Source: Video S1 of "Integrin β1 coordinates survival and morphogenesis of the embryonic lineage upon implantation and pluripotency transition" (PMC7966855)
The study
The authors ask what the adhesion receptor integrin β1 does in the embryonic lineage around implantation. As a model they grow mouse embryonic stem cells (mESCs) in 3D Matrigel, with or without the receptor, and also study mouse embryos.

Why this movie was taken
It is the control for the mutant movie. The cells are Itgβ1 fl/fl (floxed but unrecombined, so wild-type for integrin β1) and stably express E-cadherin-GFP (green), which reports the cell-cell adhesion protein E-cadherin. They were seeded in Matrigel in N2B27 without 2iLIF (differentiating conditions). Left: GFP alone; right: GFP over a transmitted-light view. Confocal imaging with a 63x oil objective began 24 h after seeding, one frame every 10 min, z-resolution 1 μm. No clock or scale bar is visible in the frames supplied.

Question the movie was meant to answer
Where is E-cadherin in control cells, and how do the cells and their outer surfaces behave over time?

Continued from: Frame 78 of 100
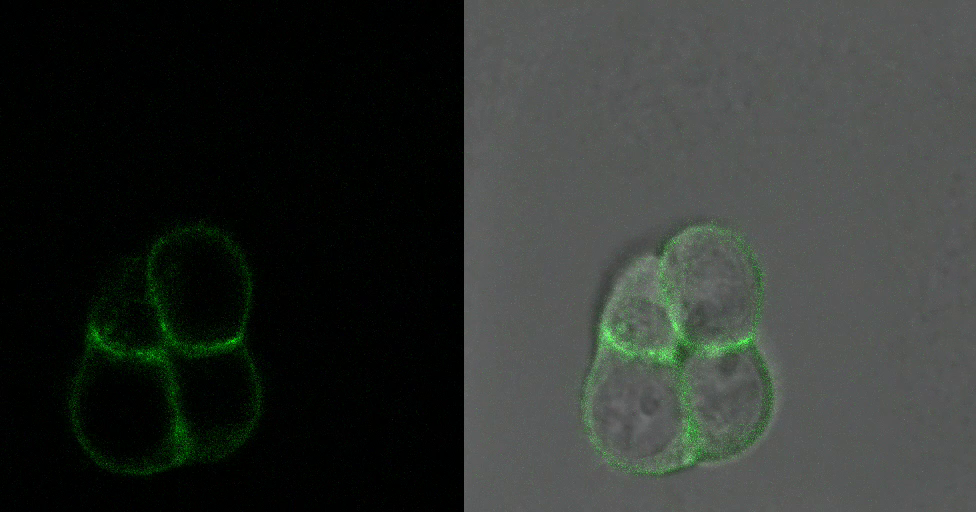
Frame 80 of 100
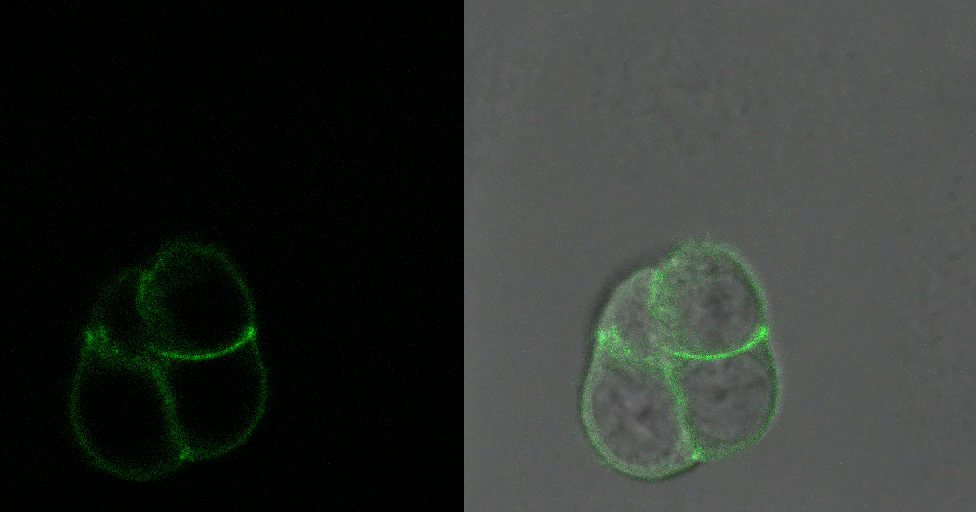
The new sister cells press together and the four-cell cluster compacts, as expected while a fresh interface settles after cytokinesis. Ten minutes in, a small round body outlined by E-cadherin lies between the sisters, indenting the rounder one. By the next frame it is gone and that cell is round again, now partly overlapping its wedge-shaped sister. A transient bleb is likely, since cortical tension is often uneven after division, but a membrane fold passing through the section is possible.

The rounder sister lowers its free pole and curves into the older cell beneath it, probably because its cortex is still tenser. E-cadherin there sharpens into a thin line, brightest at the outer edge. The wedge's lower contact becomes broad and patchy, probably a tilted membrane. The older sister junction narrows and its matrix-facing end tightens to a bright point, which fits continued maturation.

The small dark central spot has disappeared, so it was more likely a temporary gap or section effect than an early lumen. The rounder sister's darker central region may be a reforming nucleus.

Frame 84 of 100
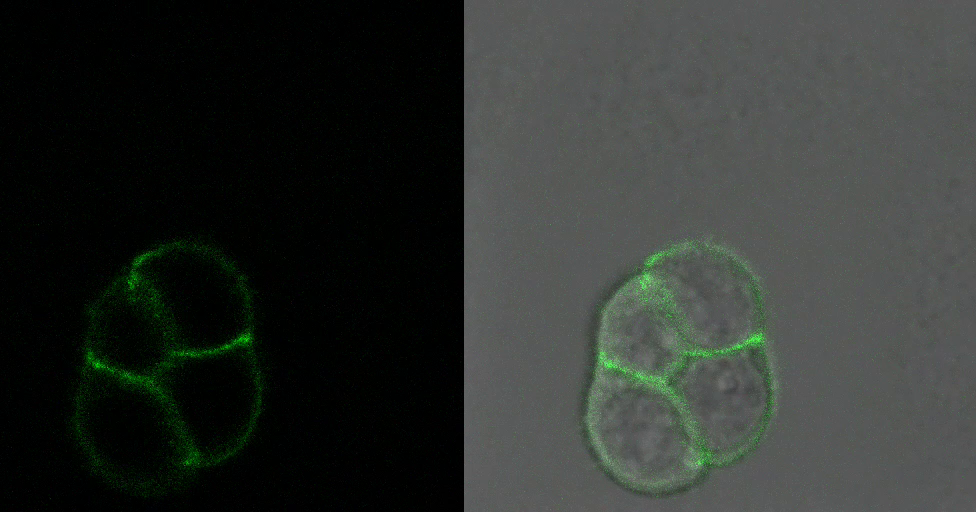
The four-cell cluster settles into a more stable packing over 40 minutes. The cells met at nearly one point, but the wedge-shaped sister now touches the older cell diagonally opposite it, along a short E-cadherin-lined contact. Four-way meeting points are usually mechanically unstable and split into two three-way ones, so tension balance probably drives this, though a changed section could expose the contact.

The wedge fills out and shows a rounder, nucleus-like region, consistent with recovery after division. Its contact with the older cell below alternates between a sharp line and a blurred band, so it is probably tilting through the section rather than repeatedly losing receptor. The rounder sister's lower contact flattens, suggesting its pressure or cortical tension is easing.

E-cadherin gathers at the matrix-facing end of the new sister junction, where a notch persists, while the rest stays broad and diffuse, probably because it is oblique or immature. A nucleolus-like body becomes clearer in one older cell. No lumen is visible.

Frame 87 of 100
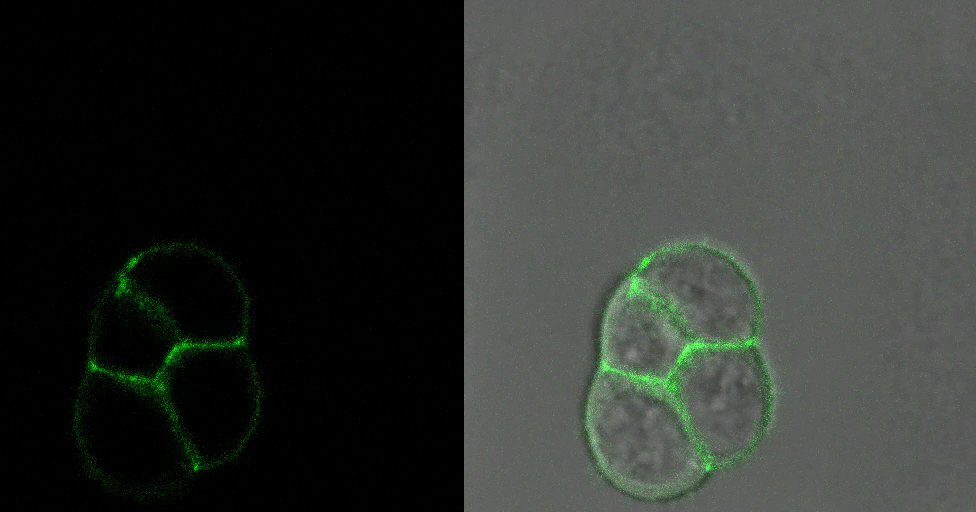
The four-cell cluster consolidates its new packing over 30 minutes. The contact between the wedge-shaped sister and the older cell diagonally opposite persists at about the same length, so the four-way meeting point has stayed split into two three-way ones rather than snapping back. E-cadherin on this young contact brightens modestly, as expected if receptor clusters there. The final frame is displayed at higher contrast than its neighbours, so its generally sharper junctions are not evidence of new recruitment.

The rounder sister's lower contact straightens until nearly flat, as expected if pressure across it is evening out. The new sisters' outer notch becomes shallower, suggesting their free surfaces are being drawn into a smoother common outline. E-cadherin persists there as a bright patch, with a separate streak on the rounder sister's adjoining free cortex. Their junction remains broad and diffuse, so tilt or immaturity still fits. The older sister junction changes less and stays continuous. E-cadherin marks the cluster's centre without an opening, so no lumen is visible.

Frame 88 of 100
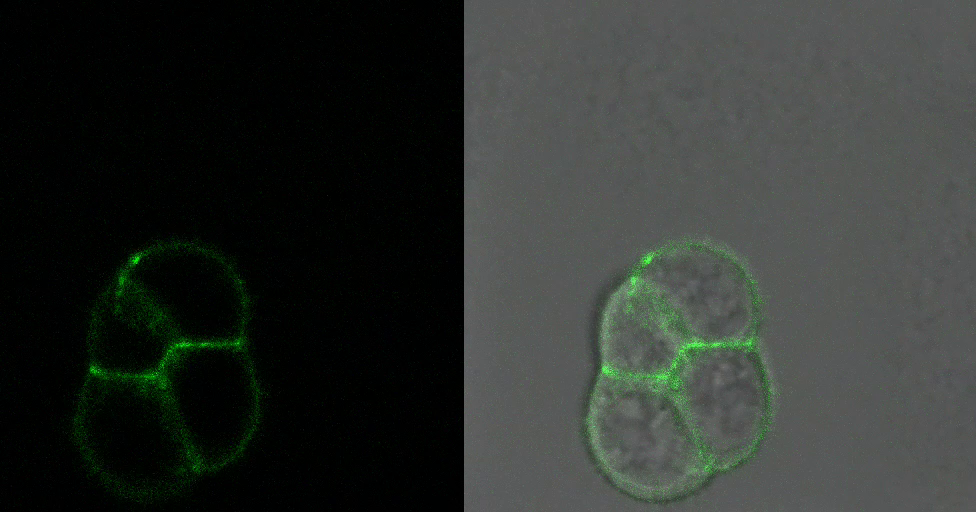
The four-cell cluster keeps its packing over these 10 minutes. The diagonal contact between the wedge-shaped sister and the opposite older cell persists at about the same length and still carries a clear E-cadherin line, so the tensions there may be near balance.

The clearest change is along the contact between the wedge and the older cell below it. It straightens from a slight slope to nearly level, and E-cadherin is bright at its outer end. Pressure and tension across it are probably evening out, as they did earlier under the rounder sister.

The new sisters' junction stays broad and diffuse, with E-cadherin spread over the wedge's side, best explained by a membrane sloping over or under the wedge. The notch patch is drawn out into a short line, while the streak on the rounder sister's free cortex stays bright. Junctions look fainter and softer overall mainly because the previous frame was displayed at higher contrast, so this is not evidence of receptor loss. No lumen is visible.

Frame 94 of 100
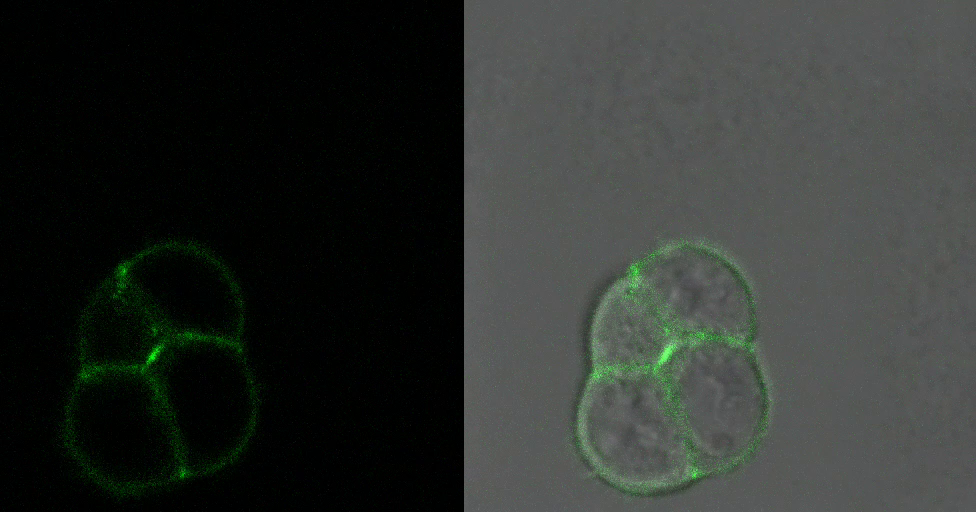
The four-cell cluster concentrates E-cadherin at its centre over this hour while keeping its packing. The short contact between the wedge-shaped sister and the diagonally opposite older cell keeps about the same length, but from about halfway through it carries a bright patch that intensifies into a compact bar, nearly twice as bright as before. Local receptor clustering would reinforce this young contact. Meanwhile, the outer upper-lower contacts fade and broaden, so receptor may be redistributing inward, although membranes tilting through the optical section could cause both changes. The doublet also favoured the middle of its contact before the divisions, so central enrichment has returned in the larger cluster. It could precede rosette polarity, but no polarity marker is shown and no lumen is visible.

At the new sisters' outer notch, the separate streak and junction patch draw together into one smaller patch, as expected if their shared edge is consolidating. The rest of their interface becomes fainter and more diffuse, still fitting a sloping membrane. The older cell beneath the rounder sister bows slightly into it, so the earlier flattening was not a final balance.

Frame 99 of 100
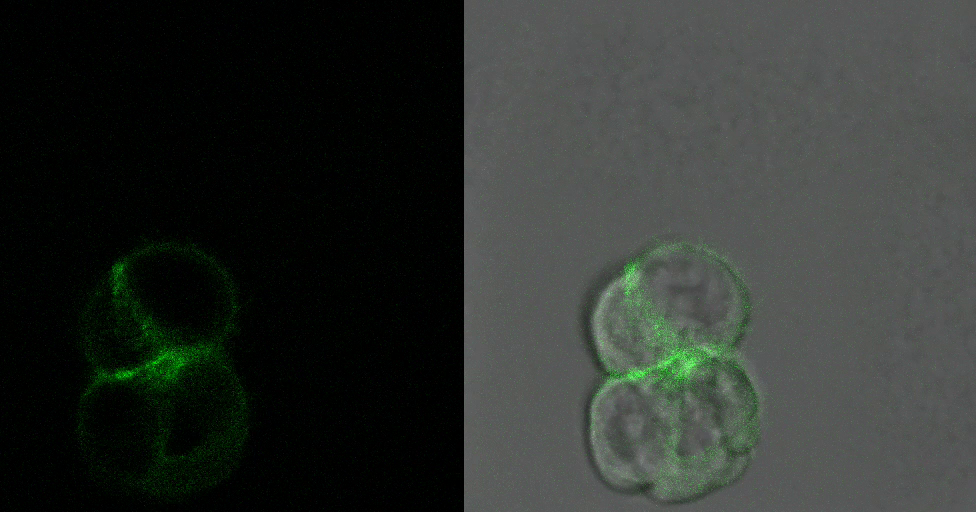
The cluster abruptly loses its settled packing in the last 10 minutes, after a slower build-up of imbalance. Over the preceding half hour, the older cell below the wedge rounds and bows the older sister junction into its sibling, and the diagonal contact looks somewhat shorter just before the change. That cell's pressure or cortical tension was therefore probably rising, although a changing section could contribute.

Then the clefts between upper and lower pairs deepen, and their shared contact narrows by about a quarter. The upper sisters change less. The lower cells become several overlapping lobes with diffuse E-cadherin, most simply explained by their rolling through the optical section. Division or blebbing is possible, but no furrow or chromosomes are clear, and these cells were born only about five and a half hours ago.

E-cadherin broadens from a compact bar into a bright central patch and band, probably combining retained adhesion with membranes seen obliquely. No lumen is visible.

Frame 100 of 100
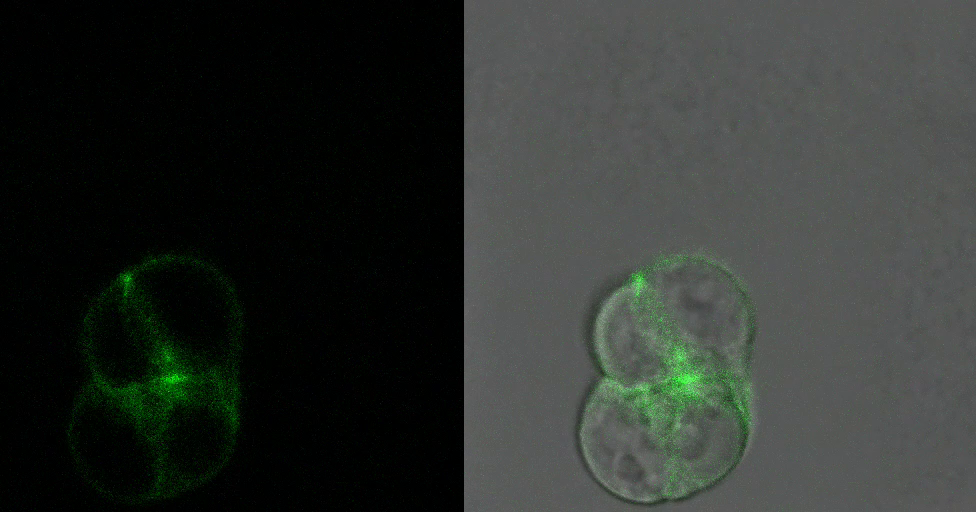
The four-cell cluster closes up again within 10 minutes, at least on one side. The cleft between the rounder sister and the older cell beneath it fills into an almost continuous outer surface, while the wedge's side stays notched. The overlapping lower lobes resolve into two rounded cells, one with a clear nucleolus-like body, so rolling through the section explains the previous frame better than division or lasting loss of packing.

E-cadherin concentrates into a compact bright spot where the cells converge, with a second patch just above it in the upper sister junction. The wedge's lower contact loses its sharp line and becomes diffuse, probably because the membrane has tilted.

Over about 16.5 hours, these control cells kept E-cadherin mainly at cell-cell contacts and favoured the centre twice: the middle of the doublet's contact for hours before division, and the meeting point of the four cells at the end. Their outer surfaces lost most of the early projections when the upper cell entered mitosis and did not rebuild long ones. Central enrichment could favour rosette formation, but without polarity markers that remains a guess. No lumen has opened, which is expected this early: in similar cultures lumens start after about 48 to 72 hours (PMC9753465).

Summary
E-cadherin binds neighbouring cells together, while cortical tension rounds them up and limits each contact. From 0 to 2.2 h the doublet stayed joined behind a deep cleft, and its junction widened by a tenth to a fifth by 3.8 h. It then held near balance for hours. From about 4 h until the first mitosis, E-cadherin was brightest in the middle of this junction, although its clusters kept moving within that zone. The upper cell extended and withdrew E-cadherin-bearing projections into the matrix. E-cadherin filled the lower cell's nuclear space at about 10.0 h and the upper cell's at about 11.0 h, marking nuclear envelope breakdown. The lower cell divided by about 10.8 h and the upper at about 12.5–12.8 h. Junctions survived both mitoses, and the new sister interfaces gained E-cadherin. By 13.8 h the four cells had repacked, with a short diagonal contact replacing their near-single meeting point. E-cadherin concentrated centrally again from about 15 h. The cluster loosened and partly closed again between 16.2 and 16.5 h, probably while rolling through the section. No lumen opened, as expected this early; similar cultures start lumens after about 48–72 h (PMC9753465), and this movie ends at about 40 h.

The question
The movie answers this partly. E-cadherin is enriched at cell-cell contacts throughout and weaker on free cortex. Within contacts it favours the middle of the doublet's junction (frames 25–59) and later the four-cell centre (frames 91–100). The cells stay attached through division and pack together, with repeated changes in contact shape. Their outer surfaces carry changing projections (frames 1–66), then are mostly smooth and rounded (from frame 67). I saw no sustained blebbing, only one possible transient bleb (frame 79) and ambiguous lobes in frame 99. The companion movie, taken to be the mutant, instead shows rounded bulges recurring at the outer surface. Tilted membranes, focal shifts and one frame shown at higher contrast (87) limit intensity comparisons. One cluster without polarity or integrin markers cannot show what integrin β1 contributes; that needs replicates of both genotypes.

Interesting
1. Both divisions placed the daughters side by side along the existing contact (frames 66 and 78), so each inherited a neighbour. In other epithelial cells E-cadherin recruits LGN to contacts and orients the spindle (PMC5216124). The geometry is fairly clear, but the cause is uncertain from two divisions. Label spindles and LGN in many doublets, then disrupt E-cadherin's link to the spindle machinery.

2. The upper cell lost most of its projections within about 10 minutes, as its own nuclear envelope broke down (frames 66–67), and its daughters did not rebuild long ones. Mitotic cortical remodelling is the likely cause, and the lasting smoothness may reflect maturation. The timing is fairly certain; a role in matrix grip is speculative. Image actin, active integrin β1 and matrix displacement, and compare dividing with cell-cycle-arrested cells.

3. E-cadherin favoured the middle of the doublet's contact for more than five hours before any division (frames 25–59). In similar doublets PAR-3 gathers there even without division, and this needs E-cadherin, although E-cadherin itself was reported along the whole contact (PMC9753465). The central bias is clear here, but a tilted contact could exaggerate it, and its role is a guess. Image E-cadherin with PAR-3 and myosin in 3D in control and mutant doublets.

